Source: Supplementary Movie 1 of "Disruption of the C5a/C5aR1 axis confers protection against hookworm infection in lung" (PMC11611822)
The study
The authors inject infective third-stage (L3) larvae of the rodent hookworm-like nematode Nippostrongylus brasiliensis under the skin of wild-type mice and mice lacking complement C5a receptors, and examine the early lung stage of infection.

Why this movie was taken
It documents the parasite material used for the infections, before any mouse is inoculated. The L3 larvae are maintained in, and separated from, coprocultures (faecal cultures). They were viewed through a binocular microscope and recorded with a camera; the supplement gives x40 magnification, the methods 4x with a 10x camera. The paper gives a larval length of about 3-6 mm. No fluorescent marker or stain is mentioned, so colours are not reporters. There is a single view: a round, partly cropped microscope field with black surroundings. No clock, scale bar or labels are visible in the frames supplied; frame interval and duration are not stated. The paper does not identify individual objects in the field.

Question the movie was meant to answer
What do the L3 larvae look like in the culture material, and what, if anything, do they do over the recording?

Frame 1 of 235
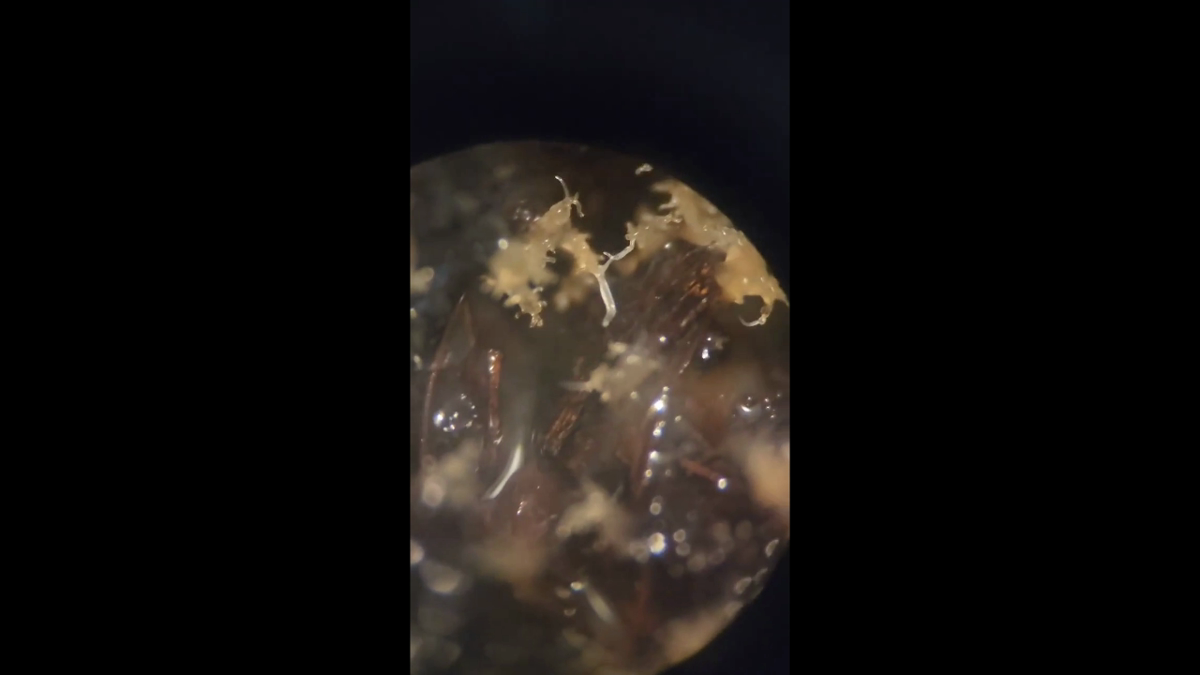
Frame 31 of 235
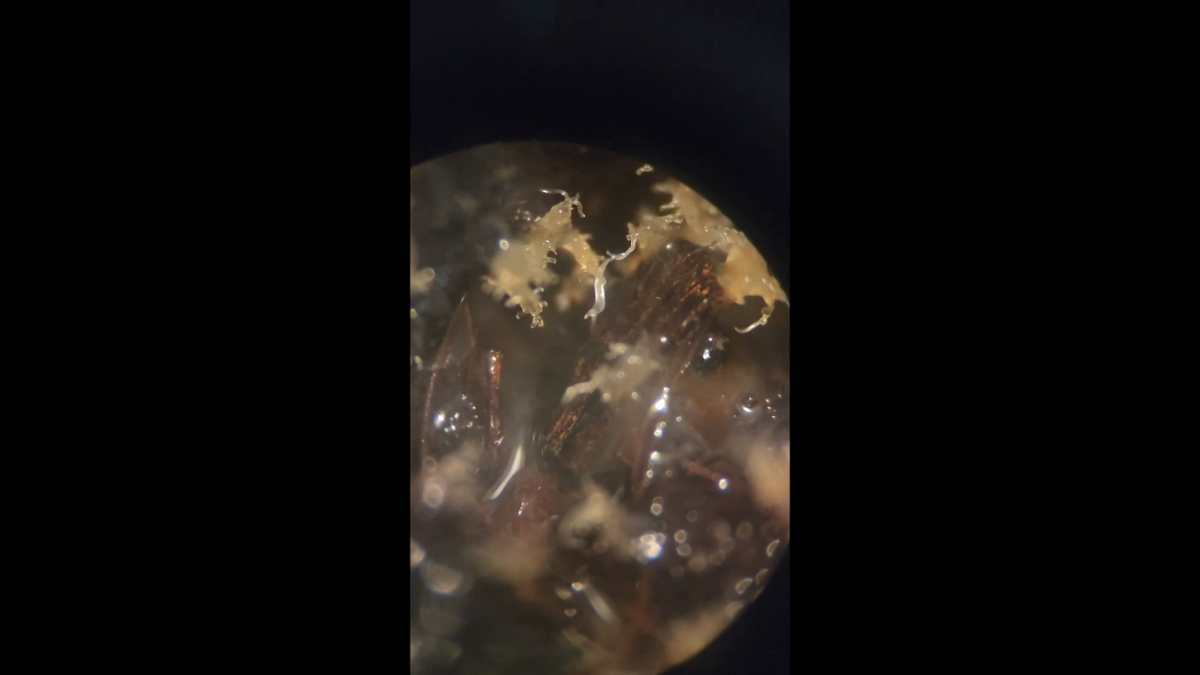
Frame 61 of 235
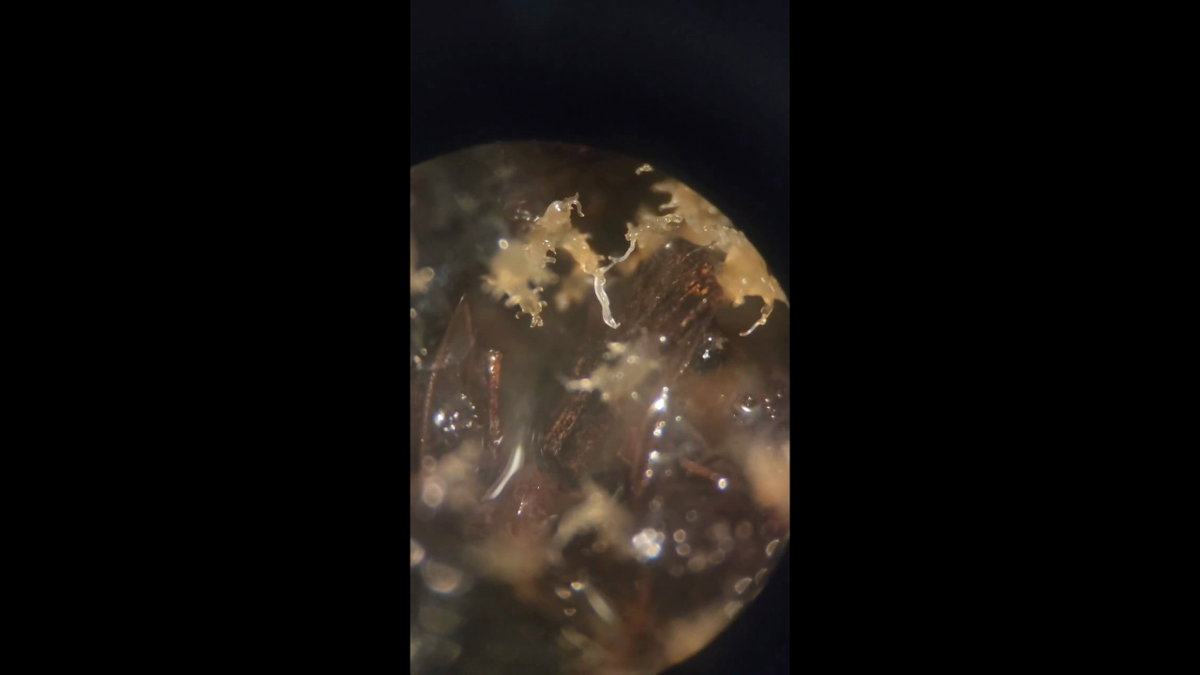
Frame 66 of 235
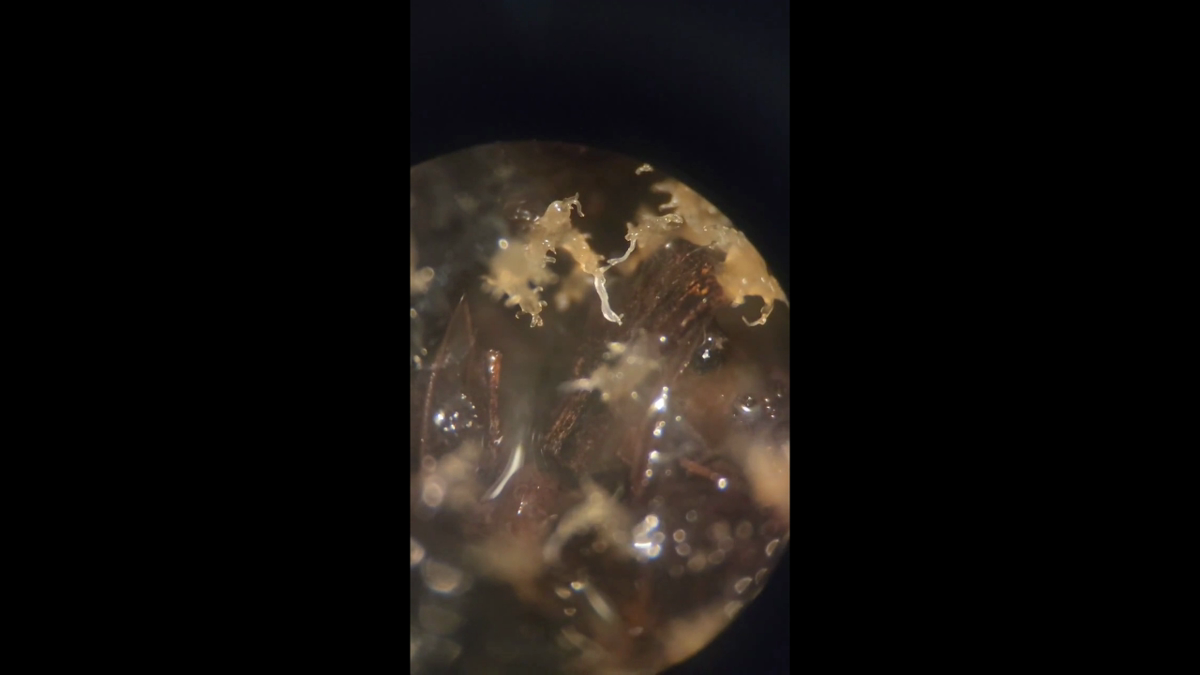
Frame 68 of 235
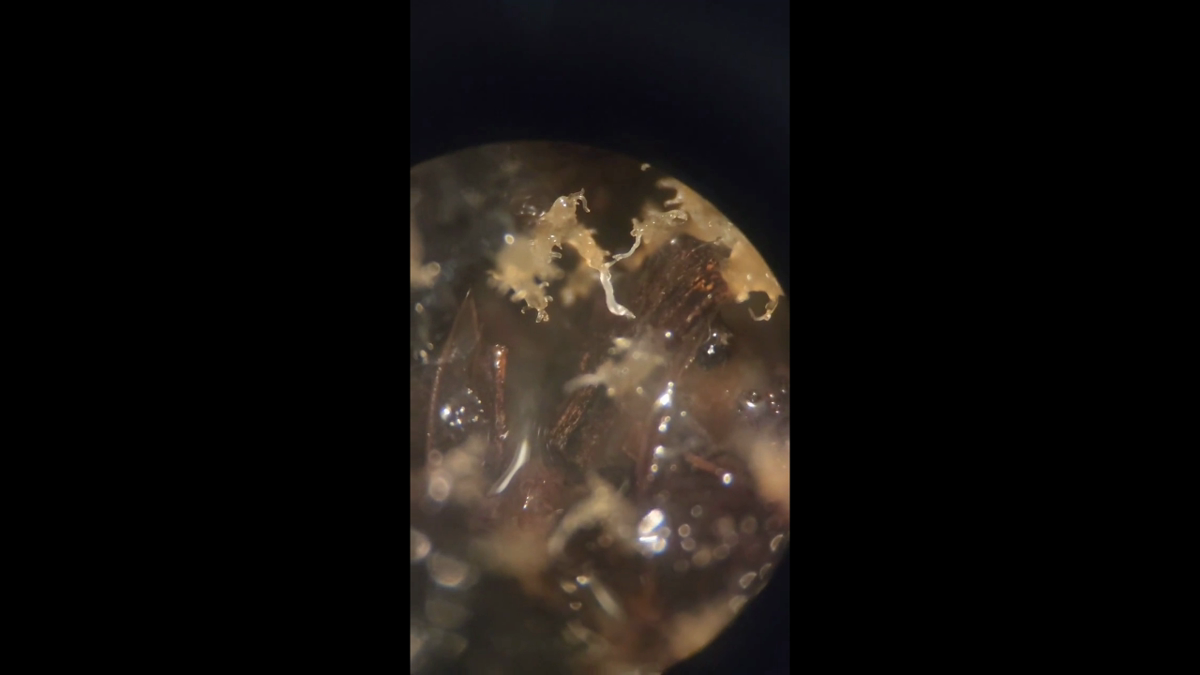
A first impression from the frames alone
Several larvae wave as one thick composite stalk. A stalk more than twice as wide as nearby single larvae swings as a unit, while its end repeatedly opens into two small tips (27-34, 98). This looks like collective waving: a wet bundle behaves as one larger appendage with its own curvature and lift (81-101). Group nictation and towering are known in other nematodes; the background describes nothing of the kind for this material. A longer reach or slower drying is speculation.

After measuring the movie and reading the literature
Hookworm-like larvae stick together and wave as one
In one movie of a faecal culture of a rodent hookworm-like worm, the two thick waving stalks that could be resolved were each made of several larvae lying side by side, bending together while their free ends opened and closed.

What cannot be tested comes first. There is one movie with no clock or scale and no second recording, so coordination between larvae, reach, drying, survival and host attachment are all untested. What follows concerns two stalks in one field.

Infective larvae of Nippostrongylus brasiliensis wait for a host by lifting and waving the body. Here the thick waving stalk on the left clump is made of several larvae. It is 9.0 pixels wide over 90 frames, against 3.7 for a single larva over 45 frames, with no overlap between the two. Its end opens into larva-wide tips that move separately in several spells between frames 4 and 67. Frame 98, cited by the first reader, is less clear. The shaft sways and then swings right, from about 9 degrees at frame 77 to 65 at frame 97, far more than the single 6-pixel camera shift could give.

The middle clump supplies a control. Two larvae form an open Y, close together at frames 140-142, and then bend as one rod 6.7 pixels wide, twice one arm. Thus 2 of 2 stalks that can be resolved are composites; a third thick appendage on the lower clump never splits and is not counted.

One measurement disagreed: a mask-and-skeleton width gave 4.5 pixels for the left stalk. I think short cropped pieces break that method, but did not inspect its masks. Double bright lines are also imperfect evidence, since one single larva showed them.

The simplest explanation is passive: a shared water film holds the larvae side by side, as surface tension does in C. elegans bundles. That is inference. The Y stays open for some sixteen frames, so muscle can resist it. 'Collective waving' fits the motion; active cooperation is not shown.

One possible transfer remains. The gap bridge breaks at its left end around frames 168-172, and afterwards the left stalk is gone. But it is one blurred event, the gap was already spanned at frame 1 by a neighbour, and worms were not followed.

The source paper does not report any of this in its text, supplement text or four figures. The nearest paper opened, PMC4133384, shows single larvae of this species nictating; towers of C. apta dauers are known. What is left as new is multi-larva waving stalks in this parasite: a modest new case of a known kind. Fast imaging at set humidity, with a hair offered to bundles and singles, would decide whether it matters.

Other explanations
1) One thick worm, about 3%: against, larva-wide tips that split and no thick worm seen there afterwards. 2) Non-worm filament or mucus strand, about 2%: against, active bending with moving ends. 3) One larva in a loose moulted sheath, about 2%: could give a thick outline, but not two moving tips. 4) Active coordination or group nictation with a benefit, about 15%: for, the whole stalk swings; against, mechanical joining alone predicts this, and neither worm-by-worm phase nor reach, survival or attachment can be measured here. 5) Camera or focus motion, under 2%: one 6 px shift against a swing of tens of degrees. 6) Crowding in a dense culture with no behavioural meaning: not excluded, compatible with the best explanation.

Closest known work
NEAREST, PMC4133384 (opened): N. brasiliensis infective juveniles nictate (stand and wave) often. Same species, stage and movement; its scoring and Movie S3 concern single animals. Left as new: two multi-larva stalks of this species waving as units. PMC6379388 (opened): C. elegans bundles held by surface tension of surrounding water, Panagrellus cited likewise. Same physical kind; other species, and networks on a surface rather than free stalks. PMC13138117 (opened): C. apta dauer towers in nature, reacting and briefly attaching to flies, citing Perez et al. 2025 (not read). Same kind of collective structure; other species, and host contact was seen there. PMC3000325 (opened): clumping in many nematodes, including animal parasites; no waving stalks in passages read. PMC10393159 and PMC12639989 (opened): single-worm nictation; no group stalk in passages read. PMC10676818 (opened): no match to my terms, uninformative. PMC10940270 (abstract only): group movement of insect-parasitic nematodes in sand. Older hookworm literature is largely outside this search.

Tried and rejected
Mask-and-skeleton width: gave 4.5 px for the stalk, against my reading; replaced by the arc measure, both reported. Tracking after frame 100: mask merges with neighbour. Counting worms from width: depth overlap unknown. Double bright lines as proof: dropped as sole evidence, since one single also showed them. Lower-clump appendage as a third case: width fits two larvae, but no split seen, so not counted. Gap contrast as proof of transfer: it shows the bridge breaking, not which worms moved. Comparing reach with singles: not possible, bodies partly buried. Camera shift as cause of swing: rejected.

